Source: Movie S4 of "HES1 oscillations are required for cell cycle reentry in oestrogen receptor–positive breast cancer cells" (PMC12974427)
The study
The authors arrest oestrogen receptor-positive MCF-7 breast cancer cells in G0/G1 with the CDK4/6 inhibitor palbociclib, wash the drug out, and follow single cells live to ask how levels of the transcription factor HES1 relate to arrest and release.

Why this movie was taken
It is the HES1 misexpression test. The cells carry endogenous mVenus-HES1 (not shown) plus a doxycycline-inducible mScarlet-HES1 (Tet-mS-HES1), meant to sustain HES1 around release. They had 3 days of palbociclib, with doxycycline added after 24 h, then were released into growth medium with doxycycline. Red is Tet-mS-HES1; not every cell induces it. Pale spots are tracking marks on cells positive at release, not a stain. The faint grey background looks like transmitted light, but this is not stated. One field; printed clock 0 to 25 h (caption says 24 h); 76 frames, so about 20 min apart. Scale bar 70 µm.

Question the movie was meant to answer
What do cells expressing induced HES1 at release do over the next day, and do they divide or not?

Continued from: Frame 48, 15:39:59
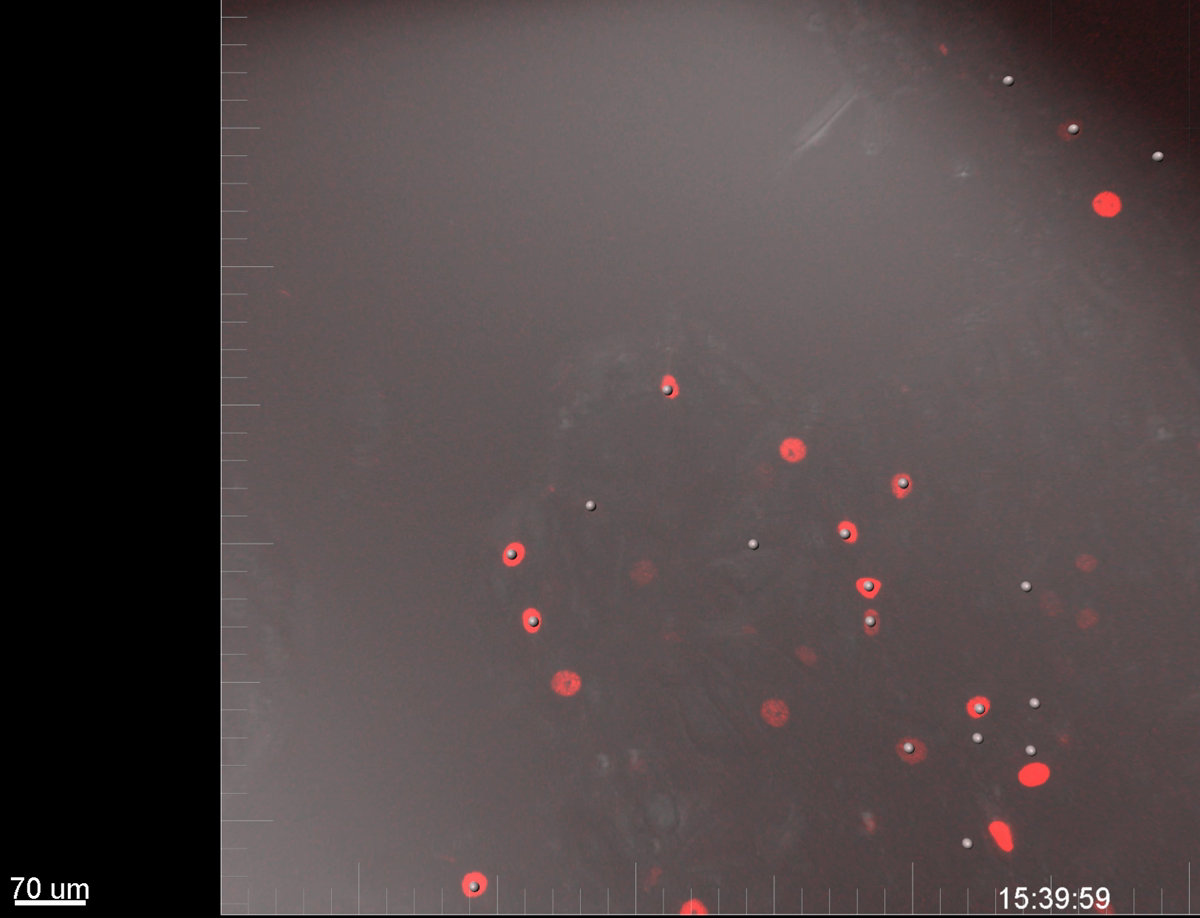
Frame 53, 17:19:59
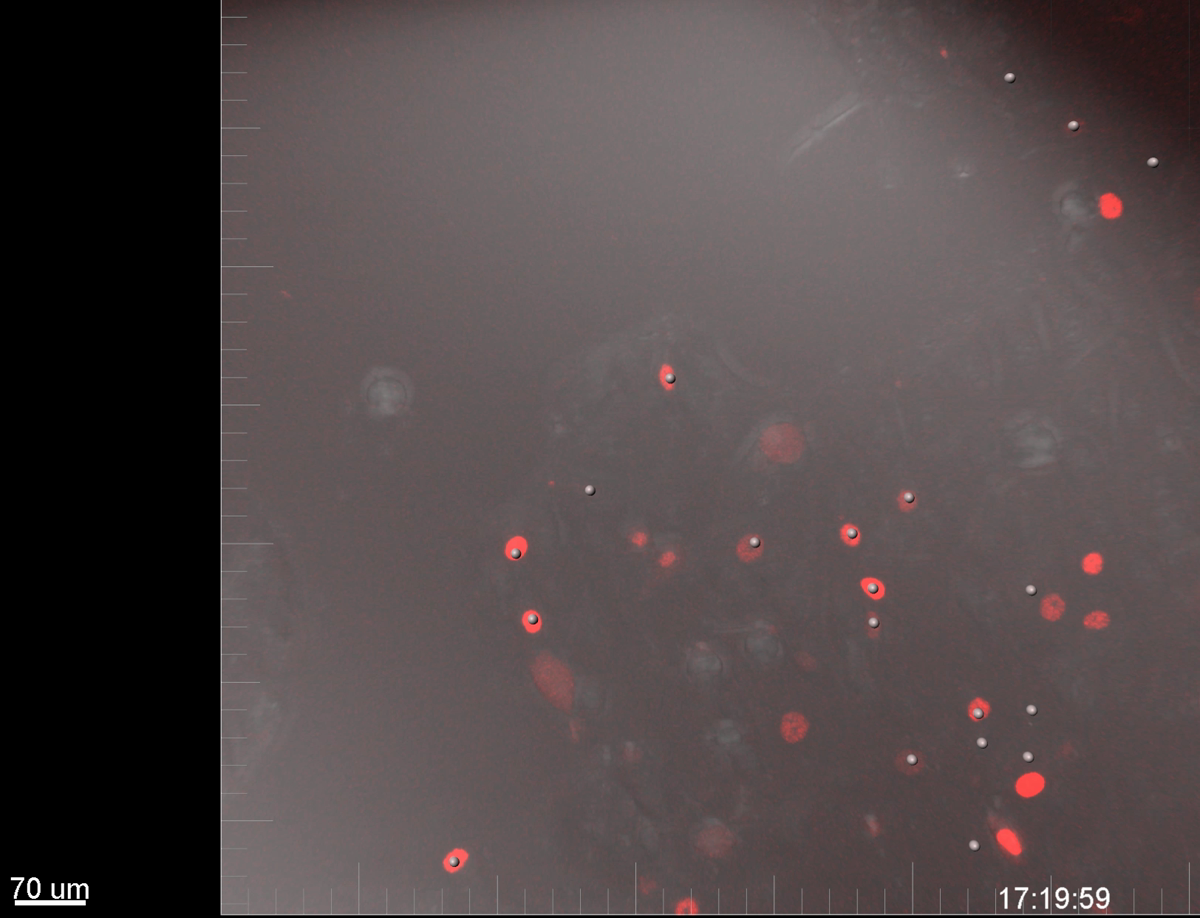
More released cells are now reaching mitosis, and the ones visibly doing so are untracked. In the faint cell left of centre, mScarlet-HES1 spreads over a larger, dim disc from about 16:00, as expected when the nuclear envelope breaks down. By 17:20 two compact nuclei replace it, so the cell has divided and its daughters have reimported the protein. At 17:00 the late-firing cell above the central column spreads its signal inside a rounded outline, and so does the cell below the left-hand pair. Near the bottom edge a dim cell-sized patch, visible from about 16:20, rounds up by 17:20. These sudden dimmings are probably dilution into the cytoplasm, not degradation. Several unlabelled cells also round up, probably for mitosis.

The cell below the left-hand pair is the one that became bright around 4:00, dipped near 13:20 and recovered. It had carried HES1 for thirteen hours, and the late-firing cell for over six, so induced HES1 does not block entry into mitosis outright.

No tracked cell is seen to divide, although those faded to background could do so unnoticed. One that had been weak near the centre regains signal from 16:40. Mitosis is attainable by now, which makes the persistence of bright single tracked nuclei more meaningful.

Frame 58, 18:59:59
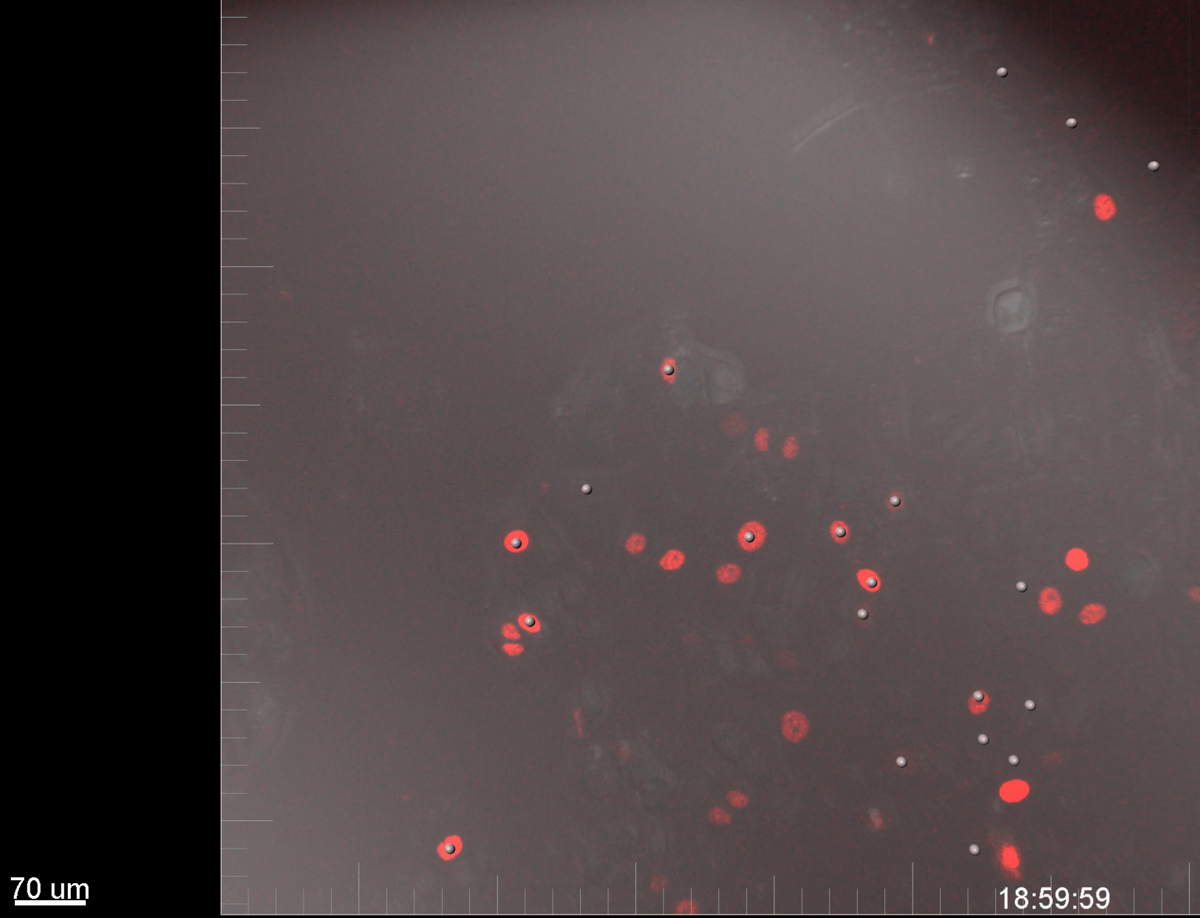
Three untracked cells complete division here, confirming that the diffuse mScarlet-HES1 at 17:20 marked mitosis. The late-firing cell above the central column keeps its signal spread through 18:00, then shows two small nuclei from 18:20. The cell near the bottom edge also becomes a pair by 18:20, and the cell below the left-hand pair follows by 18:40. As nuclear envelopes re-form, the daughters probably reimport inherited HES1, which concentrates the signal without requiring new synthesis. Of the earlier daughters left of centre, one brightens strongly from 18:40 while the other holds level, so the promoter is probably active in only one. A separate untracked nucleus emerges near the centre at 18:20.

No tracked cell is seen to divide. The one near the centre refills strongly with HES1 in a single large nucleus, while weaker ones fade further. The untracked upper-right and lower-right nuclei, bright since the first 4–8 hours, remain single. The largest lower-right nucleus, bright since release, turns ragged from about 18:00 with signal smeared beyond its edge, so it may be rupturing or dying.

This fits HES1 at release delaying division. But the cell below the left-hand pair had held strong HES1 from about 4:00, so early HES1 does not always prevent timely division.

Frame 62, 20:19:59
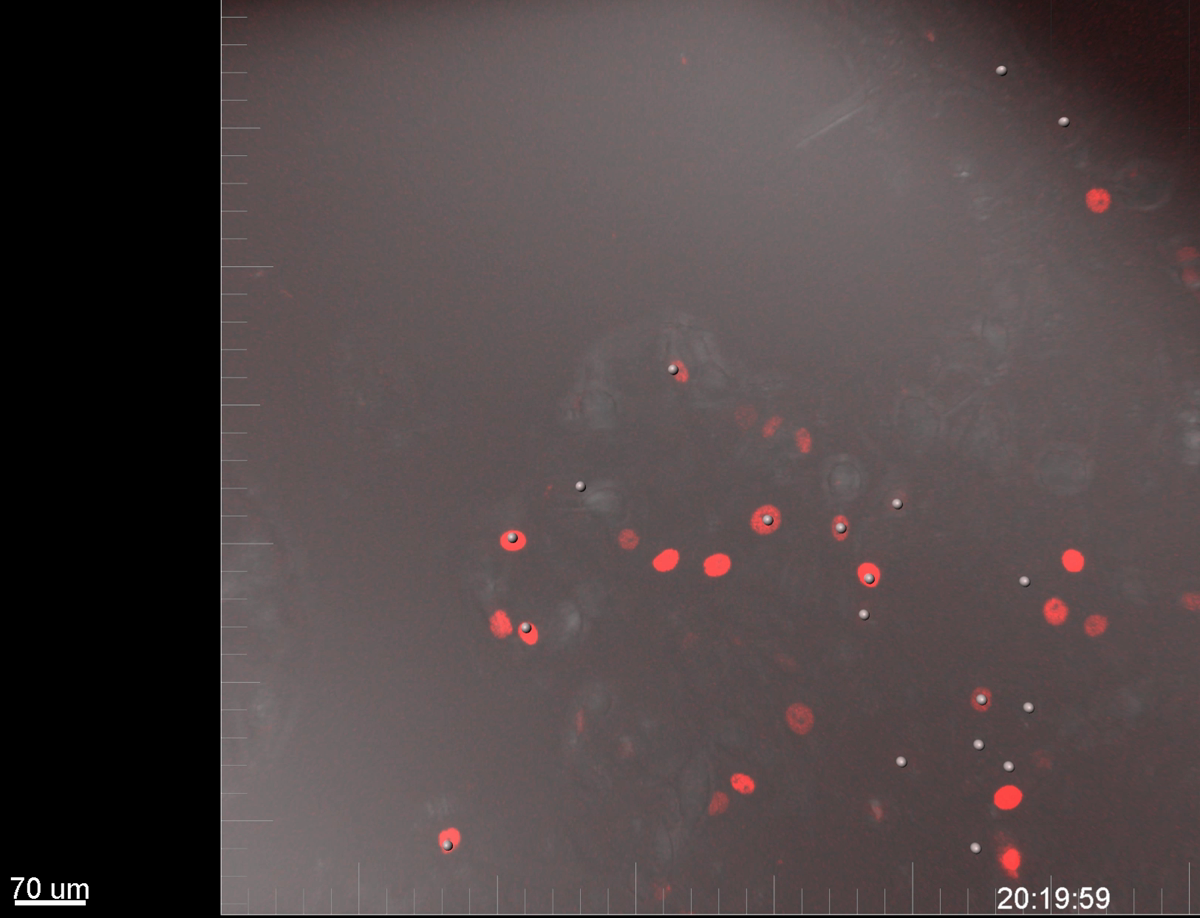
The newly divided cells are now setting their own HES1 levels, so sharing a mother does not fix their output. Near the bottom edge, one daughter fills strongly with mScarlet-HES1 from about 19:40 while its sister stays dim. Left of centre, one of the earlier daughters reaches near saturation by 19:40 while its sister fades. The second nucleus climbing there, nearer the centre, is an unrelated cell that first appeared at 18:20. Roughly equal inheritance followed by a promoter burst in one sister would explain both pairs. The pair below the left-hand cells presses together and looks like one patchy mass by 20:00; overlap seems likelier than nuclear fusion.

Another untracked cell divides at the right edge of the field: its dim, rounded body at 19:40 gives way to two nuclei between 20:00 and 20:20.

Strongly positive tracked cells remain single. The faded ones are less certain: a rounded cell appears beside the mark above the left-hand pair from about 19:40, and one upper-right mark vanishes at 19:20, with a rounded cell nearby by 20:20. Either might be a tracked cell entering mitosis, so I cannot assume that every faded cell stays arrested.

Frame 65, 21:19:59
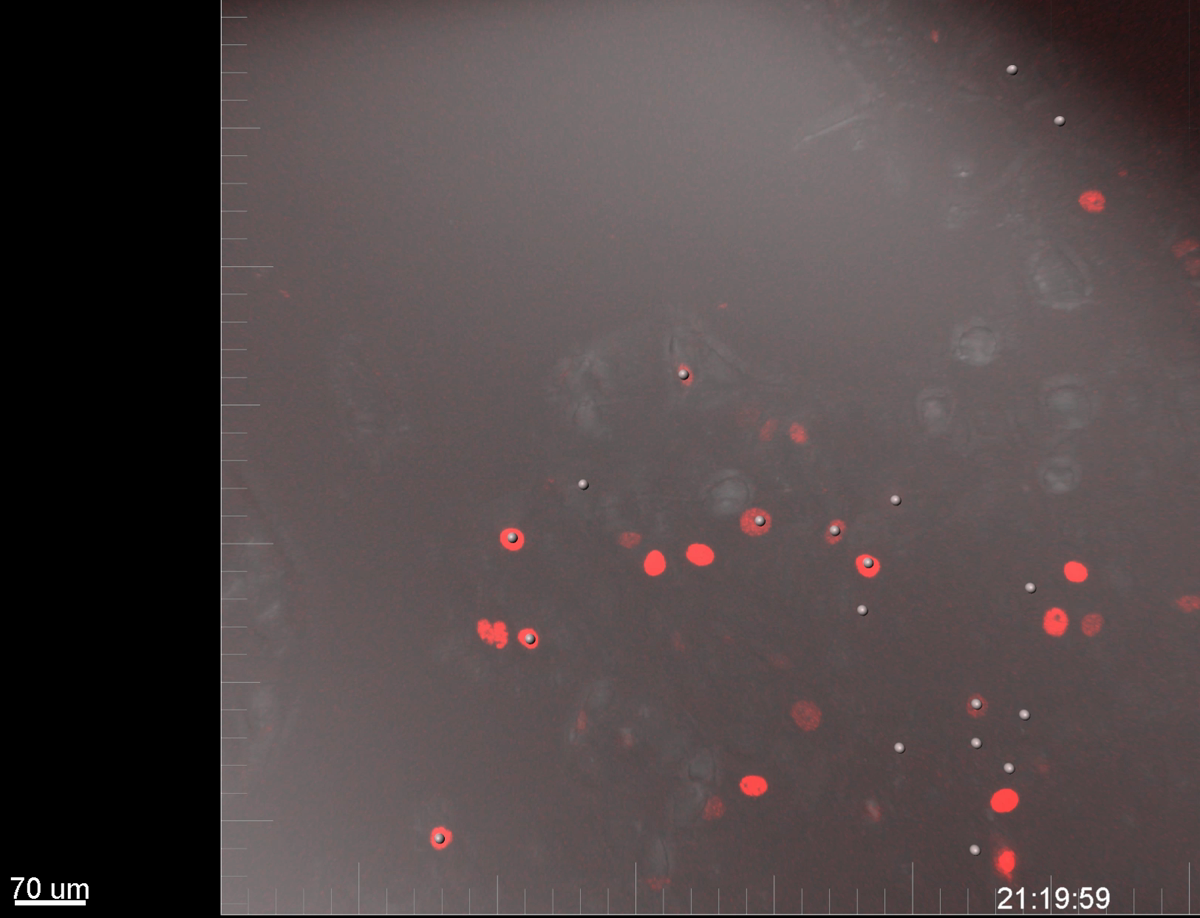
The pair below the left-hand cells is two closely pressed nuclei rather than one fused nucleus: its patchy mass broadens at 20:40 and shows two lobes by 21:00. Both look clefted by 21:20, perhaps deformed after mitosis; faulty chromosome segregation or early fragmentation is also possible. Near the bottom edge the bright daughter stays full while its sister dims, and the dim daughter left of centre fades further, consistent with continued synthesis in only one of each pair.

Tracked cells are still losing mScarlet-HES1 without dividing. The one near the centre, which had refilled, fades again in a single large nucleus, and its neighbour to the right dims too, so refilling was probably a transient burst. The other bright tracked nuclei remain single.

The rounded cell beside the mark above the left-hand pair flattens again by 21:00, a little over an hour after rounding, as a cell finishing mitosis would. The mark stays in place beside it throughout, so it was more probably a neighbour than the tracked cell. Several unlabelled cells are rounded at right, but some may be loosely attached, so rounding alone does not establish division.

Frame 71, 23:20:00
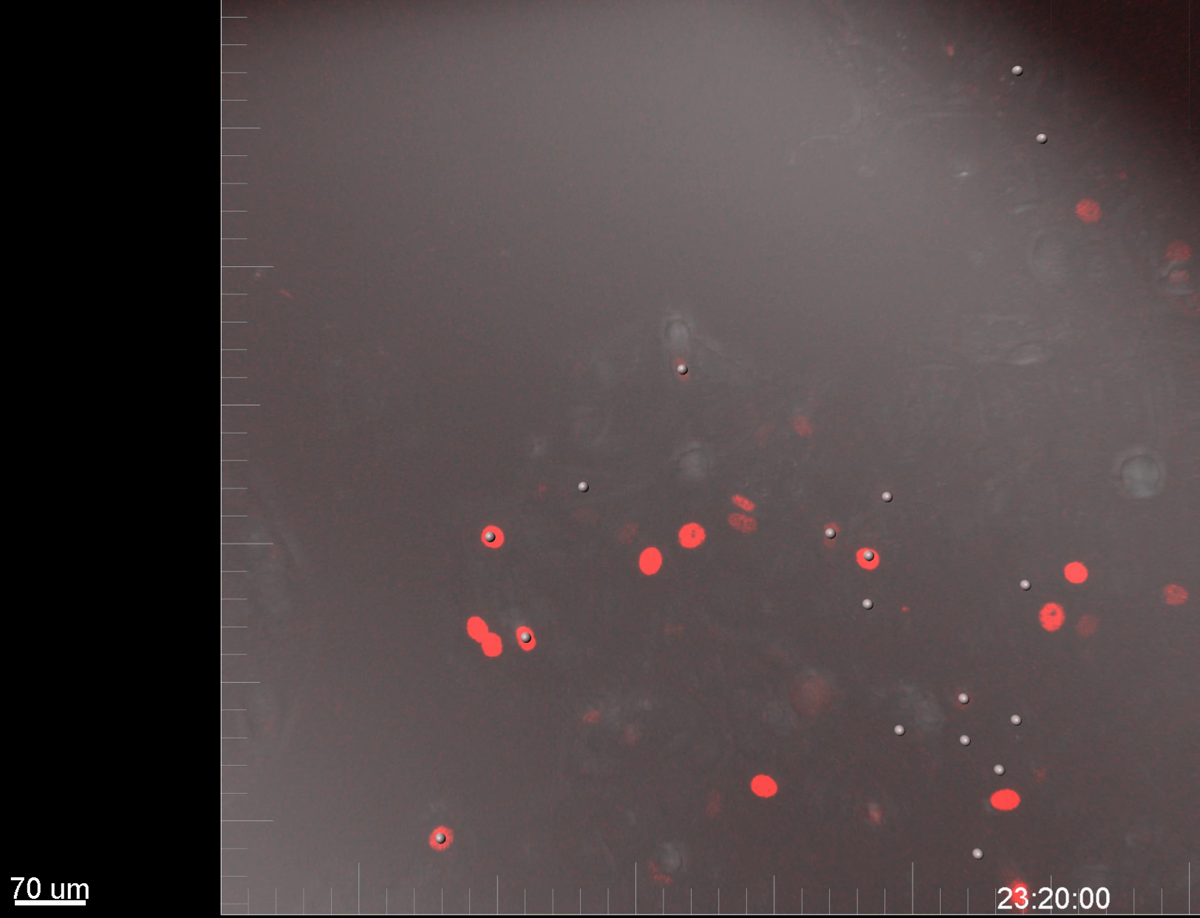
A cell that was HES1-positive at release has now divided, the first tracked one seen to do so. It is the cell near the centre that faded, refilled from 16:40 and dimmed again. By 21:40 its mScarlet-HES1 leaves the large nucleus and fills a broad, faint cell body, as expected when the nuclear envelope breaks down; two small nuclei follow by 22:40. The mark disappears at envelope breakdown, so a lost mark can mean division rather than a lost cell. The division fits falling HES1 before mitosis, but its late refill shows that renewed HES1 need not block progress, perhaps because the cell had already committed to S phase.

An untracked cell below it spreads its signal from 22:40, probably entering mitosis, though no daughters are visible yet.

The clefted pair smooths into two full, bright nuclei, arguing against the fragmentation I suggested. The four still-bright tracked cells remain single, consistent with sustained HES1 delaying division, without proving it.

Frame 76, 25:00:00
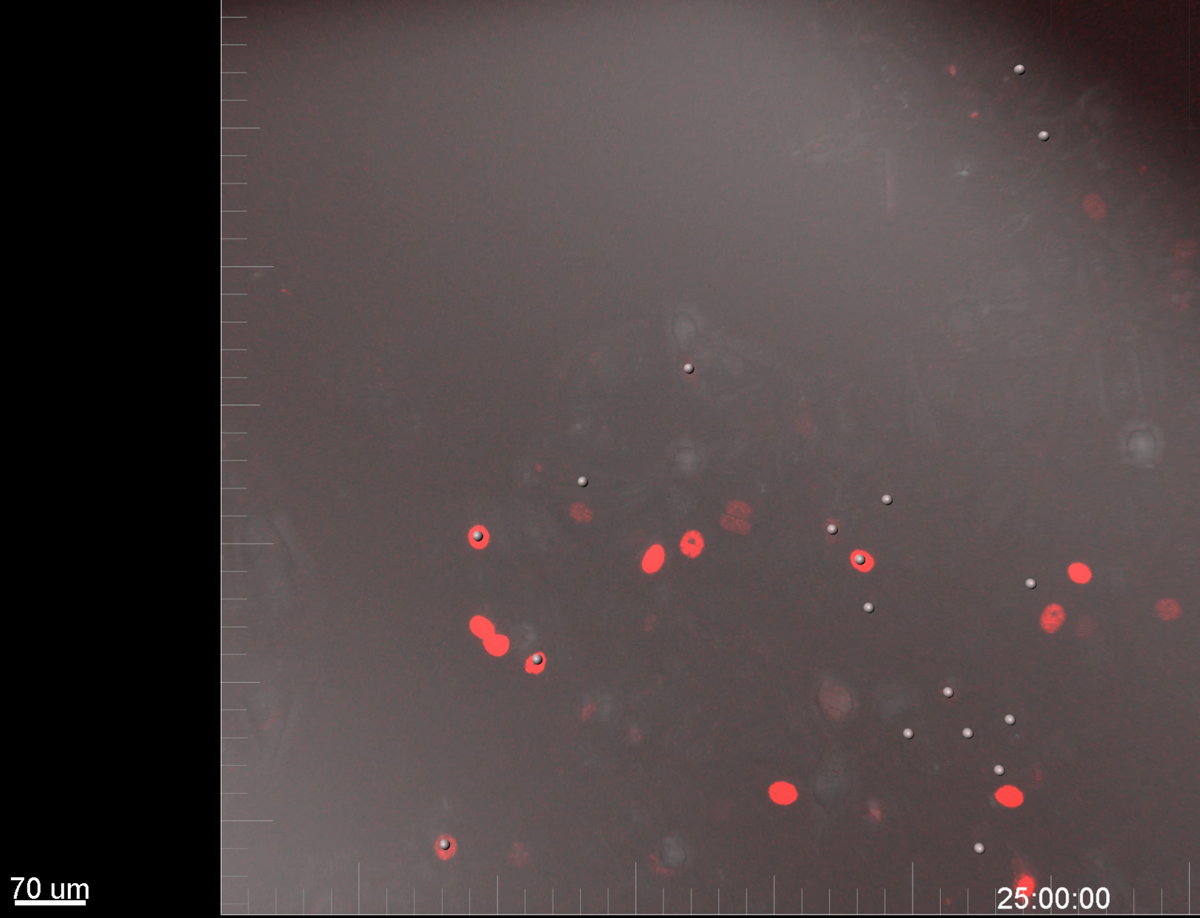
By the end of the day, none of the four tracked cells that still hold clear mScarlet-HES1 has divided. Three stay strongly filled, while the fourth, near the bottom edge, dims and turns patchy over the last two hours; all keep a single nucleus. This supports HES1 at release delaying division, but 25 hours cannot distinguish delay from lasting arrest, and the field has no matched non-inducing control. Faded tracked cells are now too dim for their divisions to be excluded.

The daughters of the tracked cell that divided broaden from flattened bars while their HES1 dims by about half, probably as chromatin decondenses and degradation outpaces synthesis.

The untracked cell that spread its signal at 22:40, the former late starter below the column, stays diffuse and rounded, with no daughters after 140 minutes. Other cells here took from about one to two hours to re-form nuclei, so it is the slowest seen, though only slightly. It may be delayed in mitosis, perhaps by the spindle checkpoint. In MCF-7 and other cells, release from long CDK4/6 inhibition causes replication stress and abnormal mitoses (PMC8922273), but HES1 toxicity or a dying cell is also possible.

Promoter firing continues: a faint nucleus strengthens from about 23:40 beside a mark left of centre.

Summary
Palbociclib washout lets CDK4/6 phosphorylate RB again, so MCF-7 cells can leave G0/G1, copy their DNA and divide. Doxycycline-driven mScarlet-HES1 was meant to stay high through this, but cells switched it on and lost it independently. About 13 of 20 tracked cells held strong nuclear HES1 at 0:00. Some faded within hours, while other cells first induced it anywhere from 0:40 to beyond 12:00. Probably, bursts of promoter activity compete with steady degradation of HES1.

The first probable division, in a barely labelled untracked cell at the right, came at 14:00–14:20. Four more untracked cells dispersed their HES1, as the nuclear envelope should break down, and formed paired nuclei by 17:20–18:40; another followed at the right edge by 20:20. One tracked cell divided between 21:40 and 22:40. At 25:00 three tracked cells still held strong HES1 and a fourth was fading, all in single nuclei. Other tracked cells had become too dim for their fate to be followed.

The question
Partly. None of the 13 cells strongly positive at release was seen to divide, and seven were still visibly single at 21:00, after the main run of divisions (compare 0:00, 15:39:59 and 25:00). The only tracked cell seen dividing, near the centre, was very weak at release. It refilled late, then divided (bright at 20:19:59, separate daughters by 22:40). The untracked dividers had little or no visible HES1 at release. In the study's movie of released cells without the induced copy (Movie S3), nuclei rose by about a third between 16:40 and 23:20, so the divisions here fall at the normal time.

This supports HES1 present at release delaying division. It does not prove lasting arrest: numbers are small, faded cells could divide unseen, one upper-right mark vanished at 19:20 with its cell's fate unknown, the marker does not report cycle phase, and doxycycline-treated non-inducing controls are missing.

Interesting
1. HES1 at release may matter more than HES1 afterwards. The cell below the left-hand pair was strongly positive from about 4:00, dipped near 13:20, recovered, and still divided by 18:40; the late-firing cell above the central column was positive from 10:40 and divided by 18:20. Yet untracked cells bright from 4:40–8:00 at upper and lower right were not seen dividing, so onset time alone does not decide. Cells positive at release may have held HES1 for up to two days before it, so long exposure could be what matters. Confidence: low to moderate. Test: timed doxycycline pulses with a CDK2 or PCNA reporter, and DNA-binding-dead HES1.

2. Sisters often diverge in HES1. One daughter brightened while the other stayed dim or faded near the bottom edge (20:19:59), left of centre (19:40) and, later than 17:00, at the right. The pair below the left-hand cells instead stayed bright together. Promoter state may be only partly inherited. Confidence: moderate for divergence, low for inheritance. Test: lineage tracking with live transcript imaging and mScarlet alone.

3. One untracked cell apparently stayed in mitosis from 22:40 to 25:00, when others took about one to two hours. Replication stress after release (PMC8922273), HES1 toxicity or dying could explain this. Confidence: low, one cell only slightly slower than the rest. Test: image labelled chromatin with and without doxycycline, then inhibit the spindle checkpoint.

